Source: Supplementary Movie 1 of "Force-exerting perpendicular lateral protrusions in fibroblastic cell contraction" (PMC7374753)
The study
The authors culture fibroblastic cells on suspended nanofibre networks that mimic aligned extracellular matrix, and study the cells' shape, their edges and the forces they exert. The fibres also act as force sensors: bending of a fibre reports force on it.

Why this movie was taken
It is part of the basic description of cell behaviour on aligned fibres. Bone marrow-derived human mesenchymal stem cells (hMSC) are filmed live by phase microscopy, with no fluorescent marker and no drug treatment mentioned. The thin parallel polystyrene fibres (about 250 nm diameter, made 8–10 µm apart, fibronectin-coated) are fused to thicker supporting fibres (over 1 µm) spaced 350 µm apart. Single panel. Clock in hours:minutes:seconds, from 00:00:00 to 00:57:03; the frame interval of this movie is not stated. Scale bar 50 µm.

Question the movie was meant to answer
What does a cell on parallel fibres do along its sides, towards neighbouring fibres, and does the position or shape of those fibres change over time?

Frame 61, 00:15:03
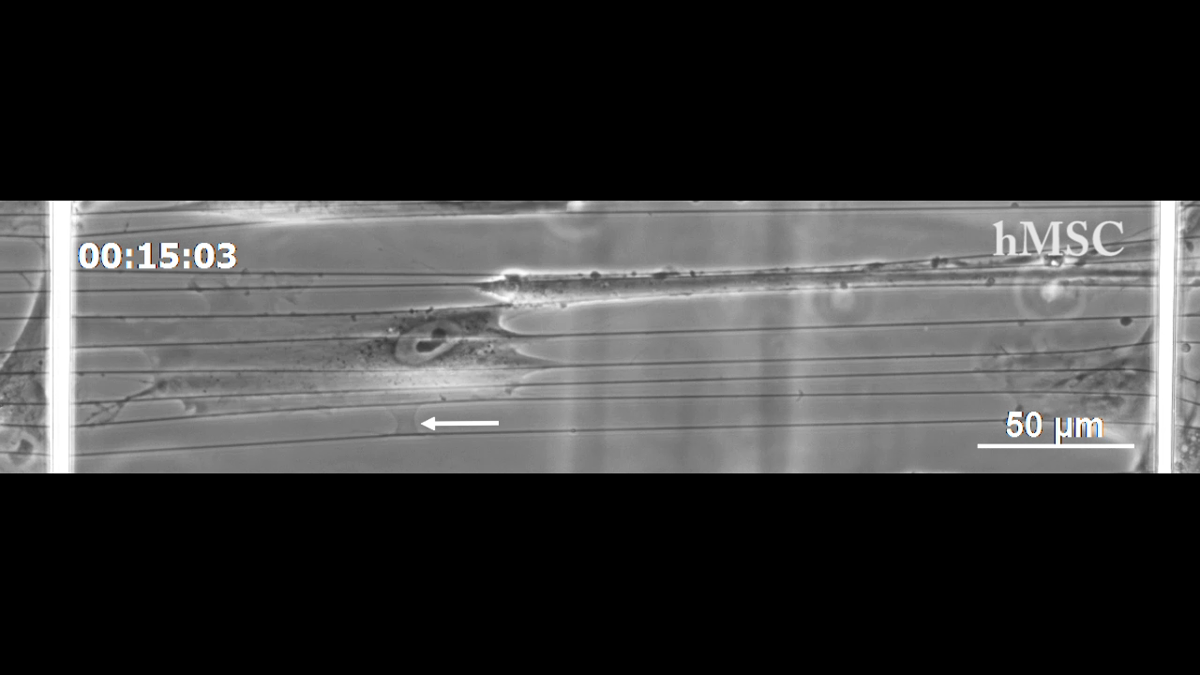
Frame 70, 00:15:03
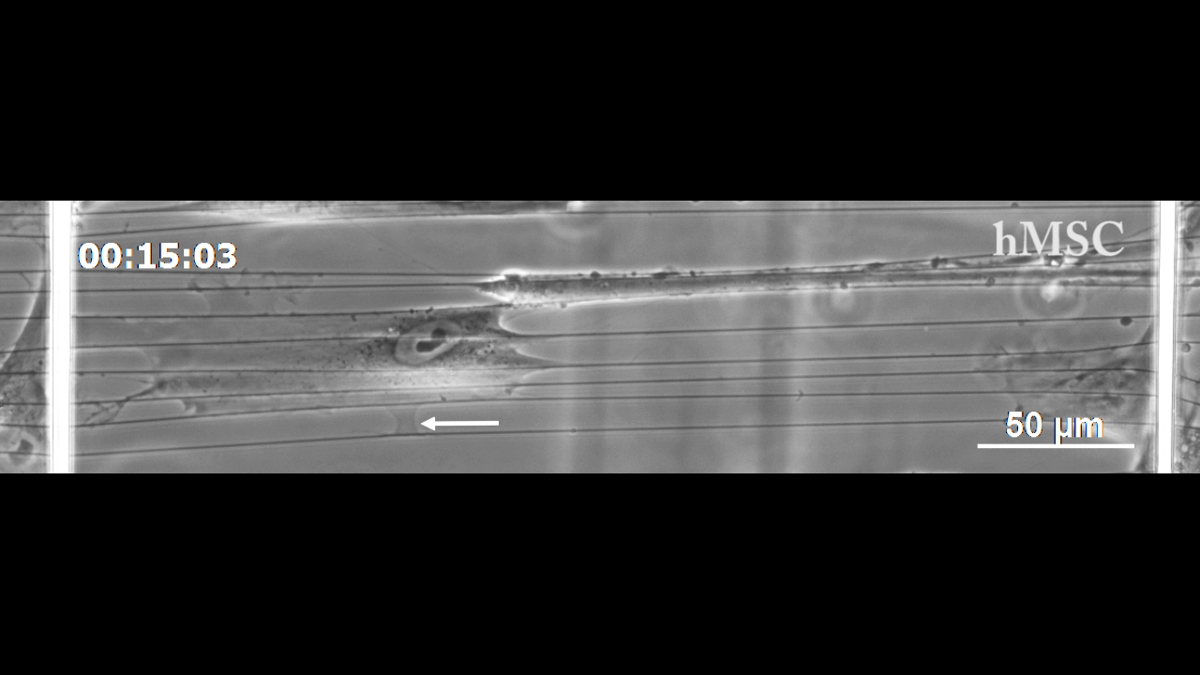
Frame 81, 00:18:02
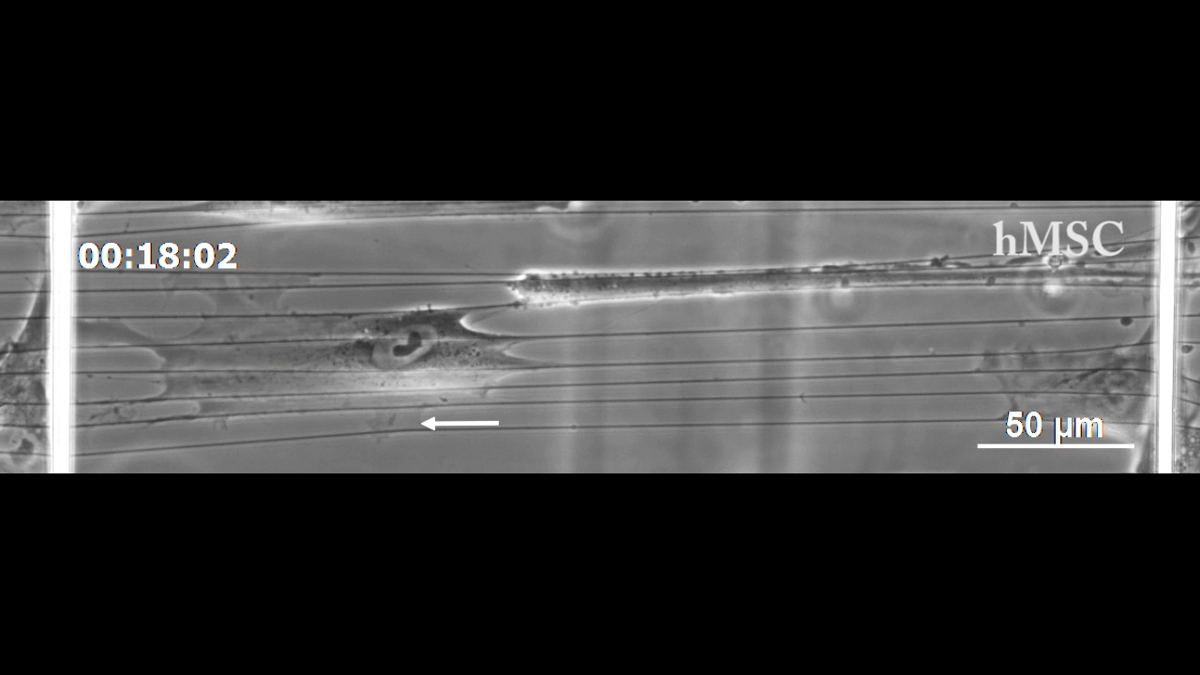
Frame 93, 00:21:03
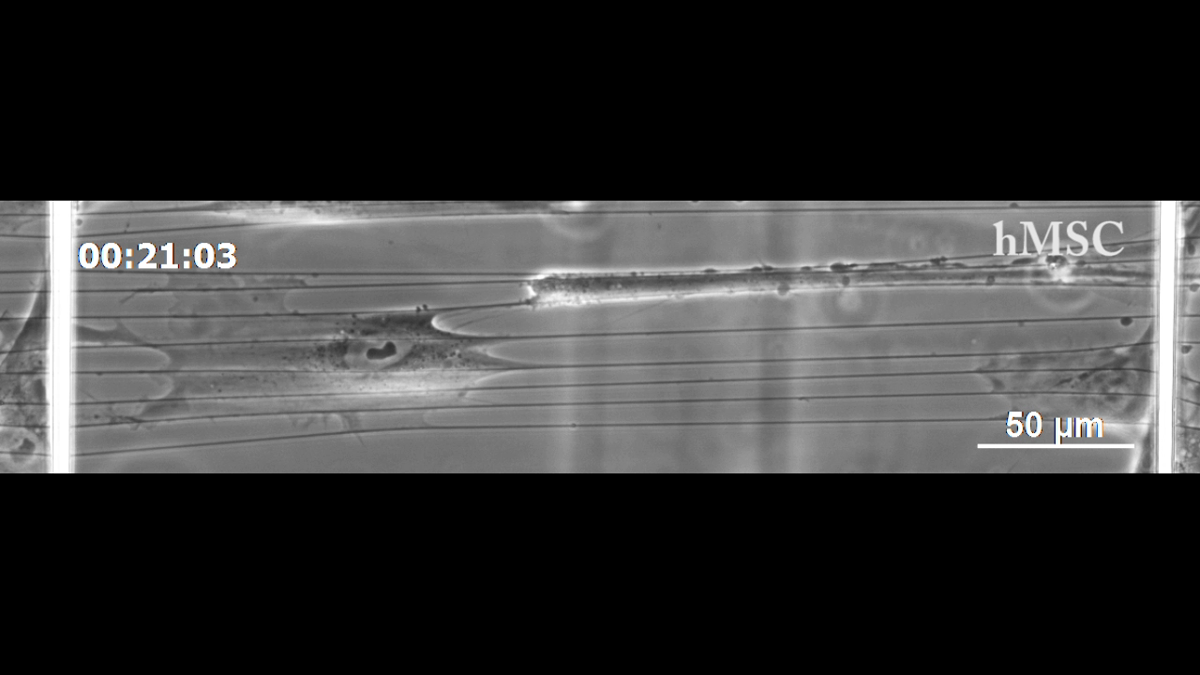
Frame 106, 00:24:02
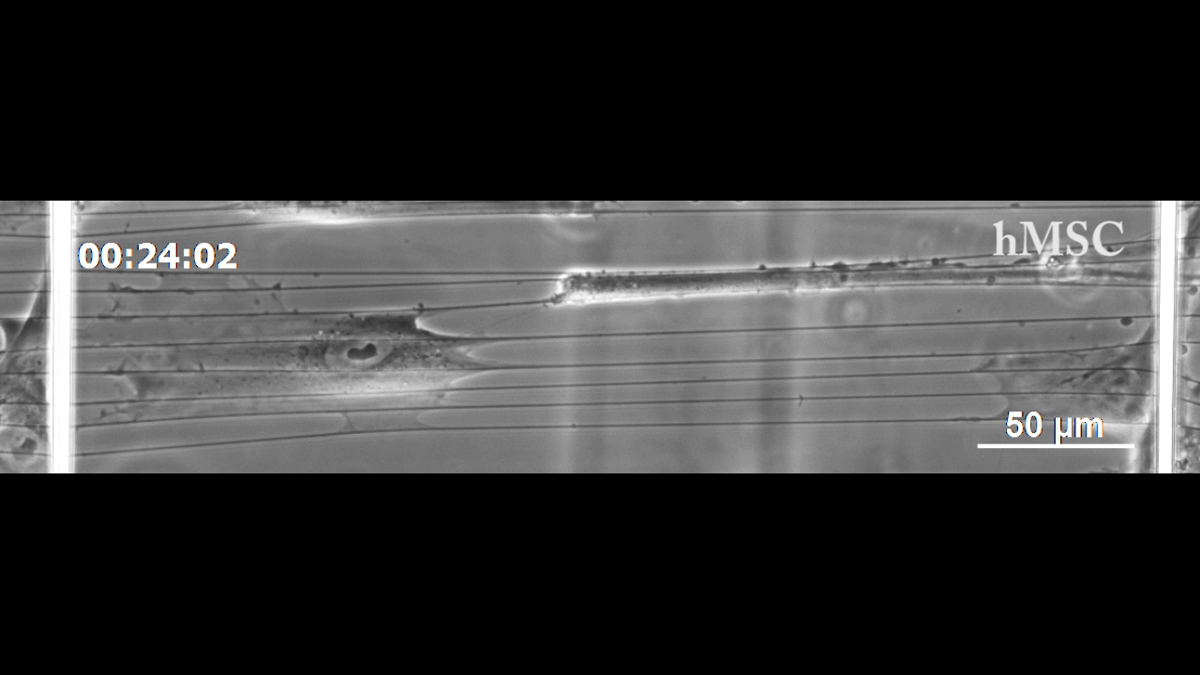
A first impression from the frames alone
The lateral sheet creeps forward in two phases, like a small crawling cell. The sheet does not widen symmetrically. From 00:15:03 to 00:24:02 its trailing border stays near the original band while folds and then a smooth border extend 20–25 µm toward the cell's front. Afterwards the trailing border moves forward most, and the deepest point of the bend moves with the remnant. Protrusion first and rear release second resemble the whole cell's migration cycle. Inference: the side span may inherit front-rear polarity, or be dragged forward by the passing body. The forward phase shows ruffle-like folds, which favours active spreading.

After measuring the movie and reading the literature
A side sheet spreads forward, then shrinks
In one of two side sheets followed on a moving stem cell, the sheet grew almost only in the direction of travel for nine minutes and then shrank from both ends and vanished, so it spread one way and collapsed rather than crawling.

First, what failed. The forward bias appears in one of two spans of this cell, and no crawling step appears in either. The movie has no actin, adhesion or Rac marker and no images closer than three minutes, so cause is untested.

A human stem cell moving left along parallel fibres throws a thread to its lower neighbour. By 15 minutes the thread has become a small sheet. The first reader saw it extend towards the cell's front, then release its rear, and likened it to a crawling cell.

The file contains only twenty real images, so the claim rests on six. I flattened the gap between the two fibres and read both borders. From 15 to 24 minutes the front border advances 16-17 micrometres while the rear stays within about 3. Width rises from 6 to 23 micrometres. Folds mark the front at 18 and 21 minutes. The nucleus travels 22 micrometres meanwhile. This half of the claim is real for this span, and towing of the whole sheet does not explain it.

The second half is incomplete. From 24 to 30 minutes the rear border moves forward 11.5 micrometres, but the front retreats about 6. The sheet shrinks to about 5.5 micrometres, its midpoint hardly moves, and it is gone at 33 minutes. The bend's peak falls from 5.0 to 2.8 micrometres over 21-30 minutes, and its fitted apex shifts modestly forward. That is collapse from both ends.

A possible cause is the cell's own tail. A dark knob on the next fibre closes from about 30 micrometres behind the sheet's rear border at 15 minutes to 4-8 from 24 to 30, when that border lets go. Three readings count against this: the front starts to retreat before the knob arrives, the rear border outruns the knob in the last interval, and the second span vanished while still ahead of the nucleus. I give this account about 50 per cent.

The second span, at 33-39 minutes, widens both ways in place. One HeLa and one 3T3 span, on cells that are not travelling, also widen both ways by eye. Three other opened movies gave no scored span, so moving and resting cells have not been compared.

The paper appears to show the early part of this event in Fig 1a, stopping at 18 minutes on its own clock. It plots total sheet width in Fig 4c, drawn symmetrically, and describes secondary twines filling in a sheet. What I read does not separate front from rear growth or describe the loss. Protrusion followed by retraction is well known. What remains new is a small directional detail, seen once.

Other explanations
1. Sheet inherits front-rear polarity and runs its own crawling cycle (the first reader; about 10%). For: one-sided protrusion with a stationary rear, then rear release. Against: the front retreats while the rear advances, the sheet does not re-advance, and the same cell's second span widened both ways in place.
2. Chance: ruffles happened to arrive on the front side of this one span (about 20%). For: 1 of 2 spans; ruffles form all along the cell. Cannot be excluded.
3. Collapse set by the sheet itself (its own contraction or detachment), unrelated to the tail (about 10%). For: the front retreats early; the second span is lost away from the tail. Against: the rear border stays put until the tail is within about 23 px.
4. Passive dragging by the body (about 7%). For: front travel (16-17 um) is of the same order as nuclear travel (22 um), and the front-to-nucleus distance is steady at 15-21 min (-35, -42, -41 px). Against: the rear border is immobile and the sheet nearly quadruples in width. Dragging could help in phase 2.
5. Artefact (drift, focus, arrow overlay, held frames; about 3%). Drift is 1 px or less. The arrow hides the lower rear border at 15-21 min, but the upper gap and the clean images at 24-30 min agree.

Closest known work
Nearest opened: PMC7374753 (source), the same event. Same: ruffle-fed secondary twines filling a sheet, total width, force. Left as new: separate front and rear border positions for one span, and its collapse.
PMC8942371 (opened, passages): local membrane protrusion-retraction cycles limited by Rac1/RhoA. Same general sequence; no fibre-spanning sheet.
PMC3305346 (abstract start only, Dictyostelium): shape waves travel from front to back along the cell side. Related to a side feature left behind as the cell passes; different cell type and no suspended sheet.
PMC7380942 (abstract start only): Rho/Rac waves coordinate leading and trailing edges. Possible mechanism, not tested here.
PMC9982589 and PMC5809563 (abstract starts only): migration on suspended fibres; the parts read do not address lateral spans.

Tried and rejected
An automatic nucleus tracker started without per-frame seeds locked onto granules, so seeded centroids were used. A first fibre trace failed at 21 min by climbing the arrow, so it was repeated with bright overlay pixels masked. A first HeLa crop covered the wrong side of the cell and was redone. The right-hand span at 30-42 min belongs to the other cell: it thins to a triangle and detaches and was not a usable repeat. Two-kink fits were unstable for the second kink, so only the main apex is quoted. An earlier draft treated the knob at x 360 at 33 min as the same knob followed before; it lies on a different fibre and is no longer used.

